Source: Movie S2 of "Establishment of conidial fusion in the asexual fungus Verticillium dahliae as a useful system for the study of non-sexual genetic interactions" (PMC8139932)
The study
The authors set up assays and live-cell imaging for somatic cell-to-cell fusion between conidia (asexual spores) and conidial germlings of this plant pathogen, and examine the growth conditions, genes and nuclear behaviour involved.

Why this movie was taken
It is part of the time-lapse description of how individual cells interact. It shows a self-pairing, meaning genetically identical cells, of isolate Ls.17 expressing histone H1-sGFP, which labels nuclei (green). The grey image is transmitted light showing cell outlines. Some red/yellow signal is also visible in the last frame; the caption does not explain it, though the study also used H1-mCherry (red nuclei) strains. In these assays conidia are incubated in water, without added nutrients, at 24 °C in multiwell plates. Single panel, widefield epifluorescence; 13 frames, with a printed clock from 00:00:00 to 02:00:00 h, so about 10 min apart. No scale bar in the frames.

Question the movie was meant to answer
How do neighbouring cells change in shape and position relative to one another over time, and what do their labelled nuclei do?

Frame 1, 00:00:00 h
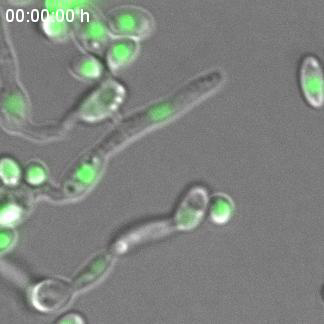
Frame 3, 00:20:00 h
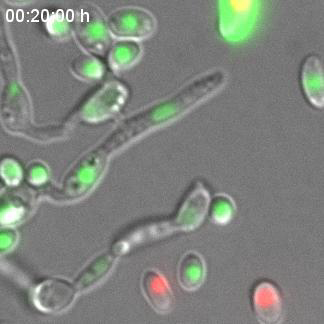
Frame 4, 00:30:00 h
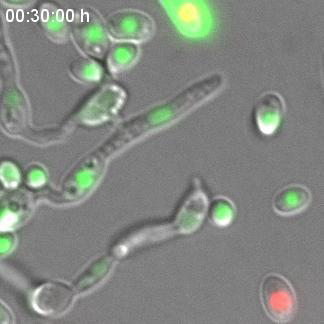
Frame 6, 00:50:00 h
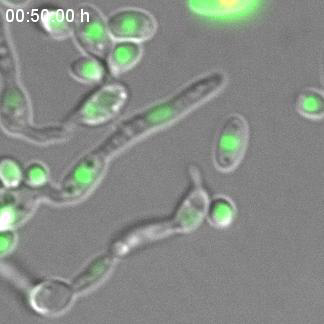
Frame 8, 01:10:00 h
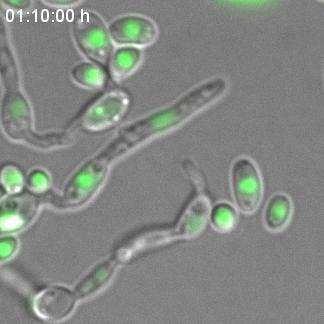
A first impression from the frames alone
A conidium with no compact nucleus starts, steers and completes a fusion tube. Frames: the conidium shows only faint, diffuse H1-sGFP from the start, yet it begins a projection by 00:20, lengthens it for over an hour, bends it and joins the germling by 01:50. No labelled nucleus enters the tube. Inference: a cell whose nucleus is degraded, dispersed or moved away may still run signalling and polarized wall building on stored proteins and mRNAs or on cytoplasm from the chain. Earlier fusion with resident-nucleus degradation (reported in V. dahliae, PMC8385987) could have produced such a cell. The unusual point is that it acts as the initiating partner. Loss of the tag or a nucleus outside the focal plane remains possible.

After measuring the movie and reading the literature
Tube-building spore probably has a dim, ordinary nucleus
A fungal spore that seemed to lack a nucleus while building a fusion tube in fact holds a faint, round, nucleus-sized labelled body in all 13 frames, most likely a weakly labelled or slightly out-of-focus nucleus, although no DNA stain was used to prove it.

The decisive test, a DNA or nuclear-envelope marker in focal stacks, cannot be run on this movie, and only one cell is at issue. What follows concerns where the label is, not whether DNA is there.

The fusion is real. The end conidium starts a projection by 00:20, extends and bends it, and meets the germling at about 01:40. No labelled nucleus is seen in the tube. The paper shows this event in Fig. 3a as type I fusion.

The premise that makes it unusual is not borne out. In 13 of 13 frames the initiating conidium's signal is one round peak in the same place, beside an unlabelled vacuole. Its half-maximum area, 140-242 pixels, is in the range of clear nuclei nearby. A blurred disc fits better than filled cytoplasm in 13 of 13 frames (0.938-0.968 against 0.717-0.907), even when the fill may shift and its vacuole may grow. The same disc fits clear nuclei at 0.90-0.96, but degradation haze in Movie S7 only at 0.38-0.45 and a hazy neighbour at 0.48-0.58.

Several measurements do not favour this reading. The body is about one third as bright as the adjacent conidium's nucleus, loses about 30% of its signal, and in frame 1 is 1.7 times that nucleus in area. The bright nuclei are clipped, so size and brightness comparisons are rough. The fill improves to 0.907 when the vacuole is as large as allowed, so haze in a small round pocket is not fully excluded. A round vacuole holding leftover histone-GFP would fit a disc equally well.

Still, all three tube-bearing compartments in the two movies that show labelled tube growth, S3 and S4, have a visible nucleus, often dimmer than in free conidia. The authors say V. dahliae almost always has one nucleus per compartment. A weakly labelled or defocused nucleus is the best explanation, at about 78%. Its cause is untested; the tag's ccg1 promoter and the focal plane are only possibilities.

The nearest paper, PMC8385987, reports nuclear degradation in V. dahliae after fusion. Colletotrichum cultures contain anucleate conidia (PMC3271119). Nothing I read reports an anucleate initiator, and this movie does not establish one. The finding is best scored as a dim, probably ordinary nucleus in an event already published.

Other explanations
1) A vacuole or autophagic body holding leftover H1-sGFP after nuclear degradation. For: dimness, slow decline, and a compact compartment would fit a disc as well as a nucleus does, so shape cannot exclude it. Against: S7 haze, the only degradation seen in this label, spreads to 627-728 px and stays so for 5 frames. About 10%.
2) Haze in a small round cytoplasmic pocket between vacuoles, no nucleus. For: starved conidia are strongly vacuolated (Fig. 1b); fill fits improve as the assumed vacuole grows. Against: disc better in 13 of 13. About 4%.
3) A nucleus being slowly lost or condensing during tube growth. For: area falls 242 to 175 px and signal 30%. Against: a chain cell falls about 40% (8,100 to 4,800), so bleaching or starvation loss is as good. About 7%.
4) Bleed from the adjacent bright conidium or compression. Against: separate peak about 33 px away in every frame. Under 1%.

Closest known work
Nearest: PMC8385987 (opened, passages): in V. dahliae CAT fusions the recipient's resident nucleus is degraded, in type III before the other nucleus migrates. Same: a fused cell can briefly lack an intact nucleus. Differs: follows fusion; not shown to start a tube.
PMC8139932 (opened): same movie and event; no anucleate claim.
PMC3271119 (opened, passages): Colletotrichum lindemuthianum, about 6% anucleate conidia in 16-day cultures, 45.5% from heterokaryotic colonies. Differs: other species; passages read do not show them starting CATs.
PMC5937734 (opened, passages): F. oxysporum CAT imaging with nuclear labels; passages read have no anucleate initiator.
PMC9729840 (abstract opening only): pollen tubes growing after physiological enucleation.
Left as new: nothing established; an anucleate CAT initiator would be new relative to what I read, but this movie does not show one.

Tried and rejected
First fill model (fixed vacuole, R2 0.69-0.73 v 0.987-0.988 on averaged frames) was unfair because only the disc could move and resize; repeated per frame with a freely shifted fill and variable vacuole, which narrowed the gap but did not reverse it in any frame. Bleed from neighbour: separate peak. Nucleus in the tube: none. Blind measurement: rejected, it separates haze from nuclei. The hazy neighbour shows a compact spot in frames 6-8; that this is a nucleus crossing focus is inference. Automated tracks that jumped (cluster, frame 13; within the haze cell) were not used. Searches for anucleate initiators found no match. Not possible here: DNA stain, stacks, counts of nucleate v haze-only initiators.

